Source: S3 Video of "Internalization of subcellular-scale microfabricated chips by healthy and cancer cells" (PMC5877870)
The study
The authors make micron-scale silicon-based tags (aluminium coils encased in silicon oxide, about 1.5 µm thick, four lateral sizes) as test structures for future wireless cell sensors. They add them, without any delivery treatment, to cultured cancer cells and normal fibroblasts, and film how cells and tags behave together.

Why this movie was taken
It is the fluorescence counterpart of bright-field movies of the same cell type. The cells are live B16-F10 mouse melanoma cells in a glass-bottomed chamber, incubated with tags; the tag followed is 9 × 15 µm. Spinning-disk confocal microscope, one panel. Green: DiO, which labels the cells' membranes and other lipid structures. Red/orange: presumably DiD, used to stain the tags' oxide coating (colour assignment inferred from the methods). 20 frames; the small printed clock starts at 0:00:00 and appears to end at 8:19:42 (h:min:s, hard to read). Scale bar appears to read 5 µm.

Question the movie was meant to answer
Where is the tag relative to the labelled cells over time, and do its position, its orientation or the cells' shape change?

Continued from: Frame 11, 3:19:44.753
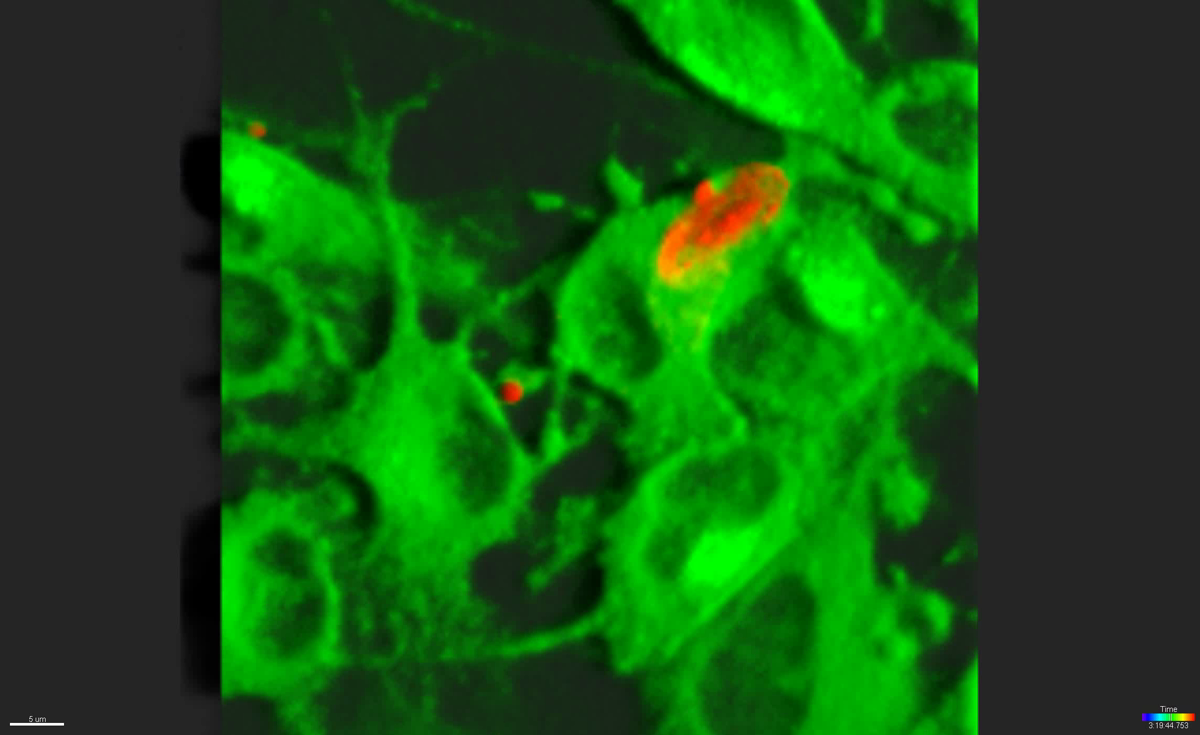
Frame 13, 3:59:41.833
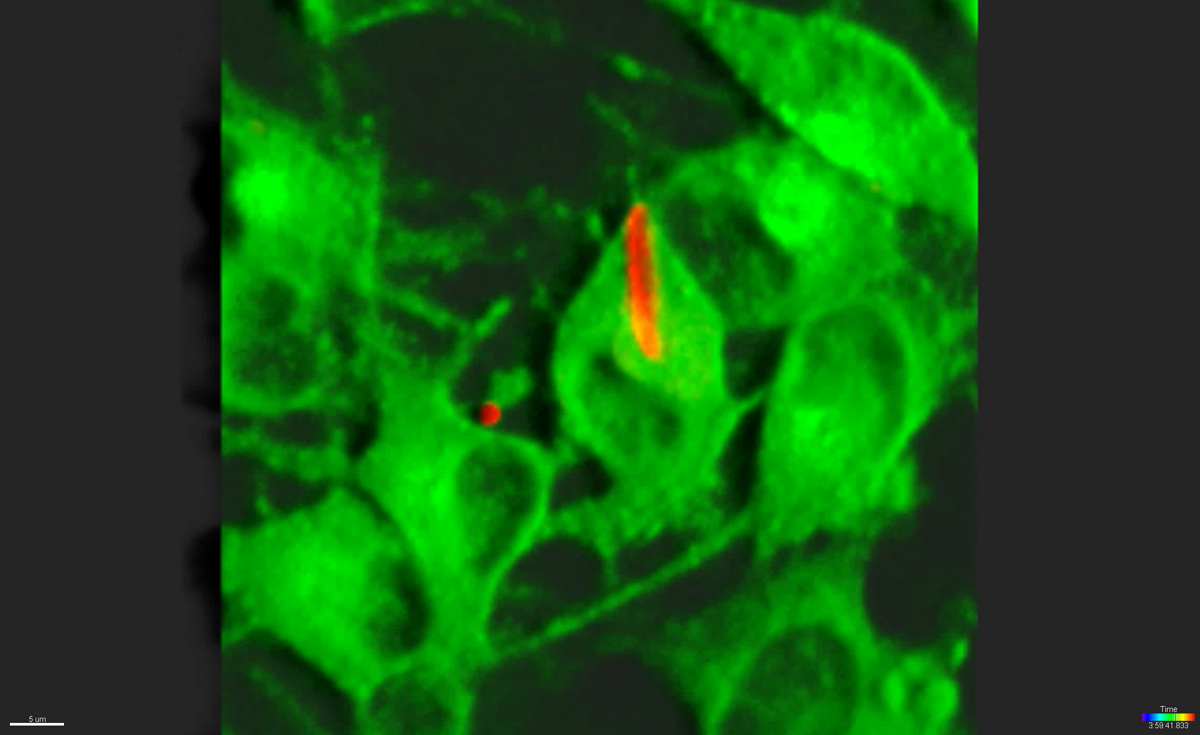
The two overlapping cells have parted, and the tag stays with the left one. The right cell's nucleus moved about 10 µm upward as bare glass opened between the cells, while the left nucleus shifted about 8 µm downward and the tag about 9 µm down and toward that cell. The two nuclei therefore belong to separate cells, and this is the clearest evidence yet of which one carries the tag. The mixed-dye puncta stay in the same cell.

The tag rolled within the first 20 minutes and now appears about 14 × 2.5 µm, matching its long, thin edge allowing for blur. It also turned some 55° further, the same way as before, about 33° and then 21° per frame. This is its fastest turning so far, and it came as the neighbour pulled away and the carrier narrowed. DiO-labelled cytoplasm flanks its inner part, and the carrier tapers to a point at its outer end. The nucleus is indented beside the mixed-dye region at the inner end, possibly pressed by tag and clustered vesicles. Holding a plate on edge between cytoplasm favours engulfment, though a deep membrane fold could also grip it.

The lower neighbour's nucleus advanced about 18 µm to the carrier's right, its intense patch becoming more diffuse as it crawled.

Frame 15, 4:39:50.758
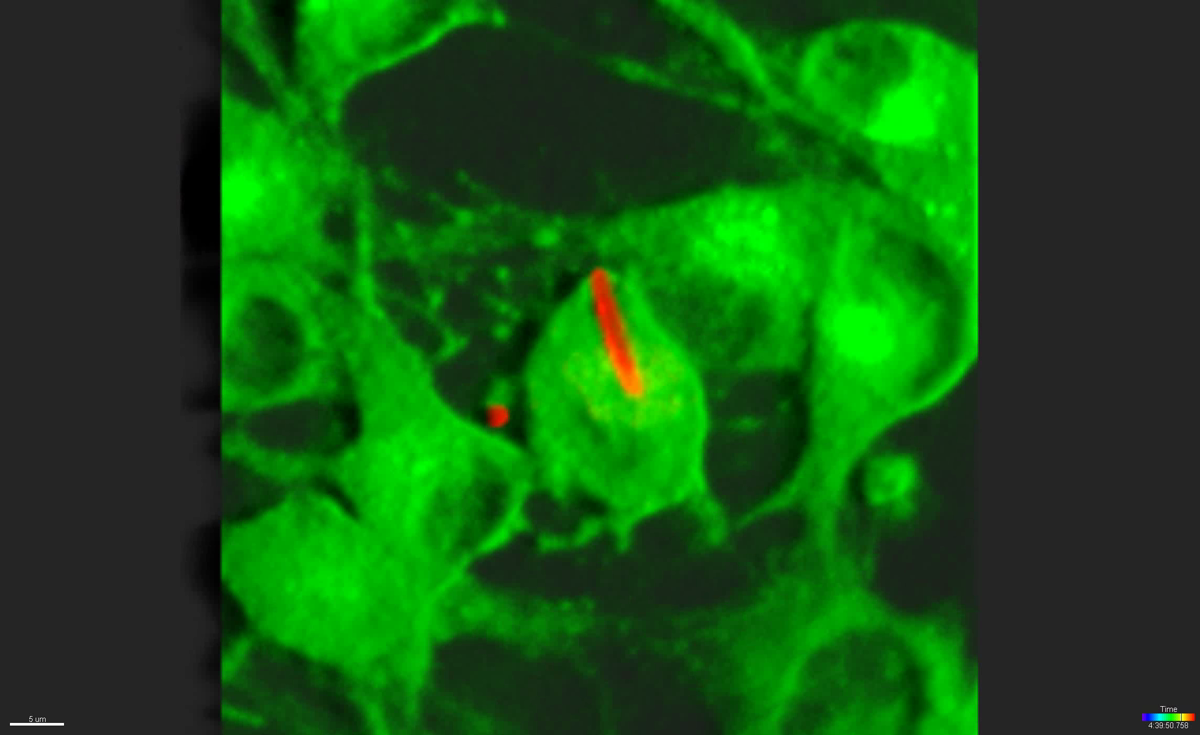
The carrier keeps the tag as it rounds up, now a teardrop-shaped body. Its pointed end drew back about 6 µm toward its nucleus and its base lost the broad lower skirt, leaving short retraction-fibre-like stubs, as expected if actomyosin contraction outpaced protrusion. The tag moved steadily with it, about 5–6 µm and turning 10–15°, while the separate DiD-like spot in the gap beside the carrier shifted under 1 µm. The tag still looks edge-on, but shorter (about 12 µm), so it has probably tilted in depth. Mixed-dye puncta now flank its inner end, suggesting shed DiD in vesicles. All this fits uptake better than loose adhesion, though a deep fold remains possible. The nucleus is less distinct, probably because the cell has thickened; early mitosis is a guess to check.

The former overlapping cell followed, its nucleus some 6–7 µm downward, re-closing contact beside the tag without taking it. The right-hand neighbour's nucleus advanced about 10 µm, leaving a tapered tail; its patch is compact again, probably regathered Golgi or endosomal membrane.

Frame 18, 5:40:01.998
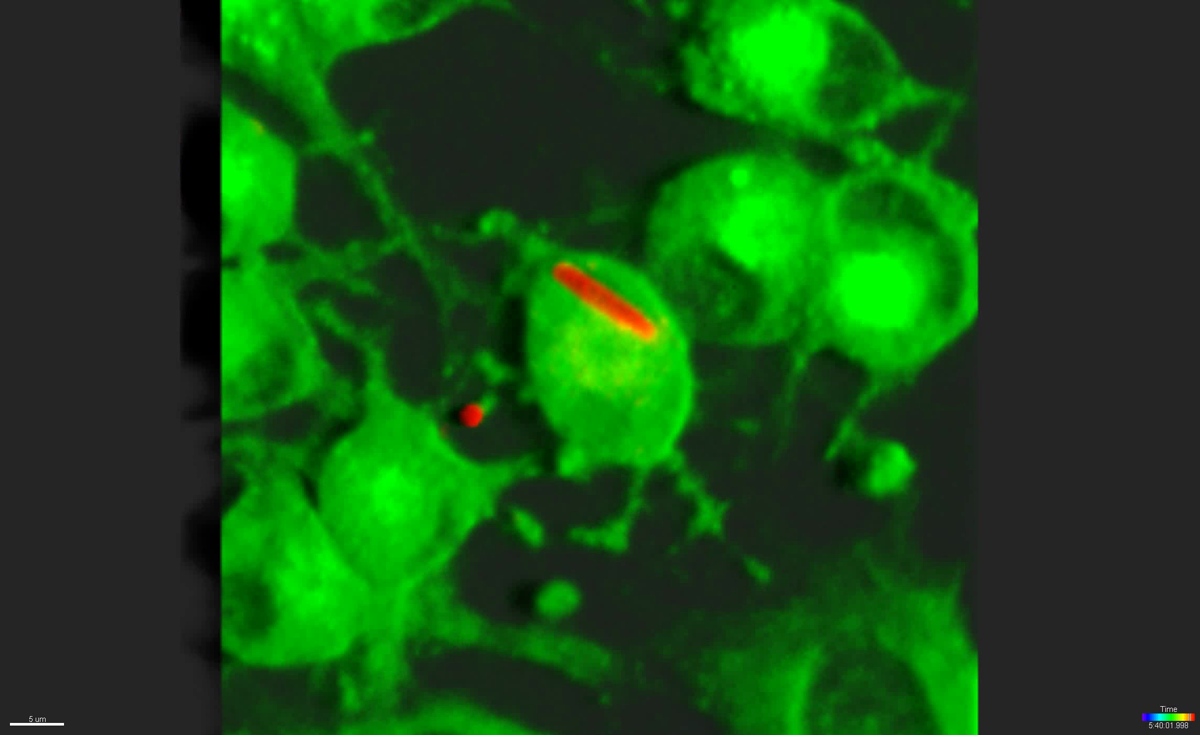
The carrier finishes rounding up, and the tag turns inside its smooth outline. The cell's pointed apex becomes a dome and its base withdraws about 4–5 µm, leaving branched retraction fibres and fragments on the glass, as expected if contraction outlasts adhesion. The tag swings about 36° towards lying across the cell, in steps of roughly 13°, 15° and 9° per 20 minutes, while its centre moves about 3 µm. It still looks edge-on. DiO-labelled cytoplasm now flanks both faces along most of its length, the best support yet for uptake, though its outer end nearly touches the margin and a deep fold is not excluded. The reshaping cortex probably turned it. Mixed-dye puncta form a cloud beneath it, probably clustered vesicles.

No DiO-excluding bar or division appears during this hour, so early mitosis is weakly supported. Several tag-free neighbours also compact and withdraw tails, so the tag need not be the cause; shared stress such as phototoxicity is one guess. The DiD-like spot beside the carrier moved about 2 µm, perhaps tugged by attached strands, whereas the isolated spot first seen on bare glass, now beneath a cell at the field's edge, shows no comparable shift, so the field itself did not drift.

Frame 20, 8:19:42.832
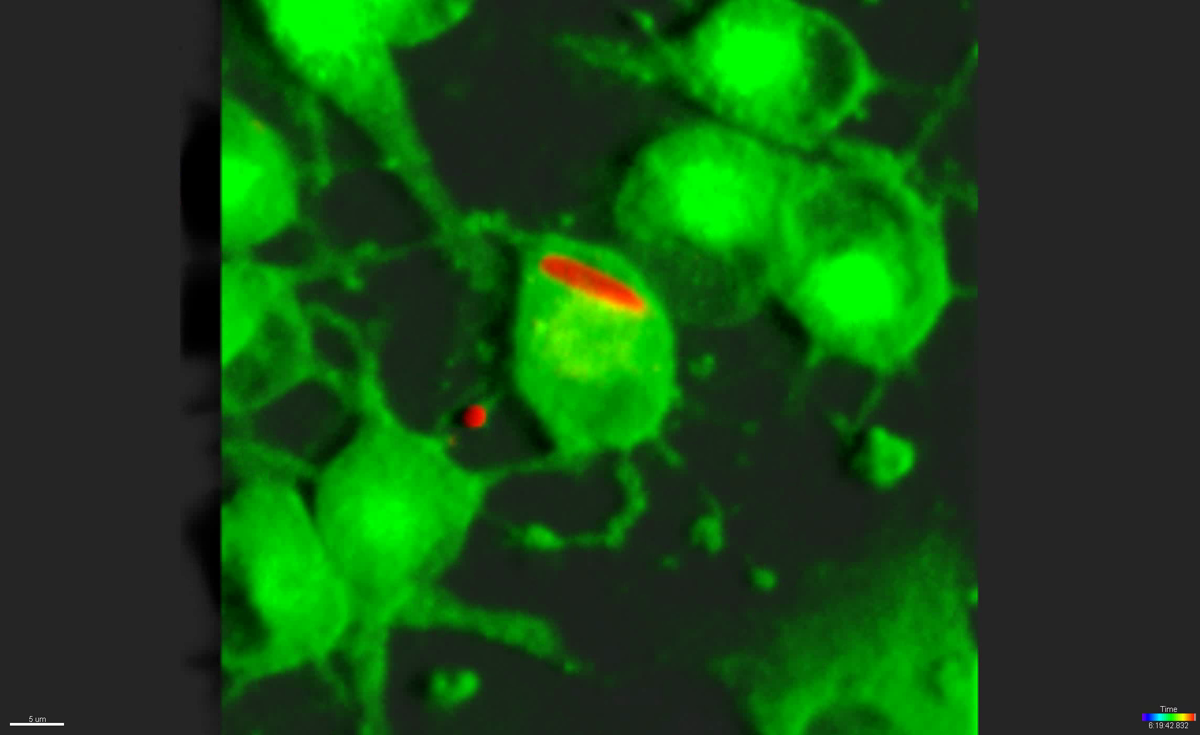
The carrier has settled into a slower, rounded state and keeps its tag. The printed clock reads 6:19:42, which fits the roughly 20-minute spacing, so this interval is about 40 minutes. The cell body and tag each shift about 2 µm in similar directions, while the DiD-like spot beside the carrier moves under 0.5 µm. The tag turns only about 10° more, some 5° in each 20 minutes against 9–15° before, still edge-on beneath the domed membrane. With the cortex barely reshaping, little force probably remains to turn it.

The mixed-dye cloud lies between the tag and a dim oval that is probably the nucleus, a perinuclear position typical of endosomes and lysosomes. A visible interphase-like nucleus further weakens the mitosis idea. One retraction fibre has broken into separate pieces; another persists as a beaded loop.

Hours of shared travel, with DiO-labelled cytoplasm on both faces, make uptake the best reading, though a deep fold remains possible. The cell's outline stays smooth and intact, but viability was not tested.

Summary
Adherent B16-F10 cells crawl by actin-driven protrusion and actomyosin contraction, leaving retraction fibres where adhesions give way. The tag begins over one cell's margin (0:00), with mixed-dye puncta already between it and that cell's nucleus. It stays near that cell while tag-free neighbours move past it, one crawling over the same region and leaving without it (1:20–2:00). A nearby cell loses its nuclear outline at 1:40; two telophase-like daughters stand there at 2:00 and have flattened by 2:20. Until about 3:20 a second cell overlaps the carrier, and the tag shifts and turns between face-like and tilted views, so its coupling is loose. It turns fastest from 3:20 to 4:00 (about 55°), rolling onto its edge by 3:40 as the cells part; it stays with the left one.

The carrier then withdraws its skirt and rounds up. The tag turns about 36° more between 4:40 and 5:40, then about 10° as the cell's outline settles. By the last frame (printed clock 6:19:42) it lies across the cell beneath a domed margin. Uptake is likely, but its mechanism was not visible.

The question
The movie answers partly. Position: the tag lies at the carrier's margin at 0:00, stays with that cell through overlap, and has DiO-labelled cytoplasm on both faces along most of its length by 5:40 and at the end. The parting by 4:00 is the clearest proof of ownership; the puncta, found only in this cell from the first frame, support the same owner earlier. Uptake is the best reading, but the movie is apparently a shaded stack projection, which cannot exclude a deep membrane fold. Orientation: it clearly changes, from a broad face (0:00) to an edge (3:40 onward), then turning to lie across the cell (5:40–6:19). Shape: the carrier goes from spread to teardrop (4:40) to rounded (5:40 onward). Tag-free neighbours also compact, so the movie does not show that the tag caused this.

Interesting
1. Mixed-dye puncta lie between the tag and the carrier's nucleus from 0:00 and form a cloud by the end. DiO-bright patches in other cells lack the DiD-like signal, so it is not dye bleed-through. They could be endosomes or lysosomes carrying DiD shed from the tag, or membrane delivered to a tag-containing compartment. Confidence is moderate that they are vesicles, low on their identity. LAMP1 or Rab7 markers, with a covalently stained tag, would test this.

2. The tag stands on edge as the carrier narrows and thickens, beside a nucleus that looks indented at 4:00. In the study's S1 movie the order is reversed: the tag is edge-on in a compact melanoma cell and turns face-on as that cell spreads. In its S4 sections a larger tag stands on edge within a rounded cell, close to the nucleus. Cell height may therefore set how a rigid plate lies. The turning is clear; its cause is a guess. Three-dimensional imaging of actin and lamin, with myosin II inhibition, would test it.

3. Tagged and untagged cells retract late, leaving beaded fibres and DiO-positive fragments. Light or dye stress, a changing medium or ordinary contraction could explain this; the retraction is clear, the cause unknown. Unilluminated, undyed and tag-free controls with viability dyes would separate these, and labelling tetraspanin-4, which stabilises migrasomes on retraction fibres (PMC9950420), would show whether any fragments are migrasomes.

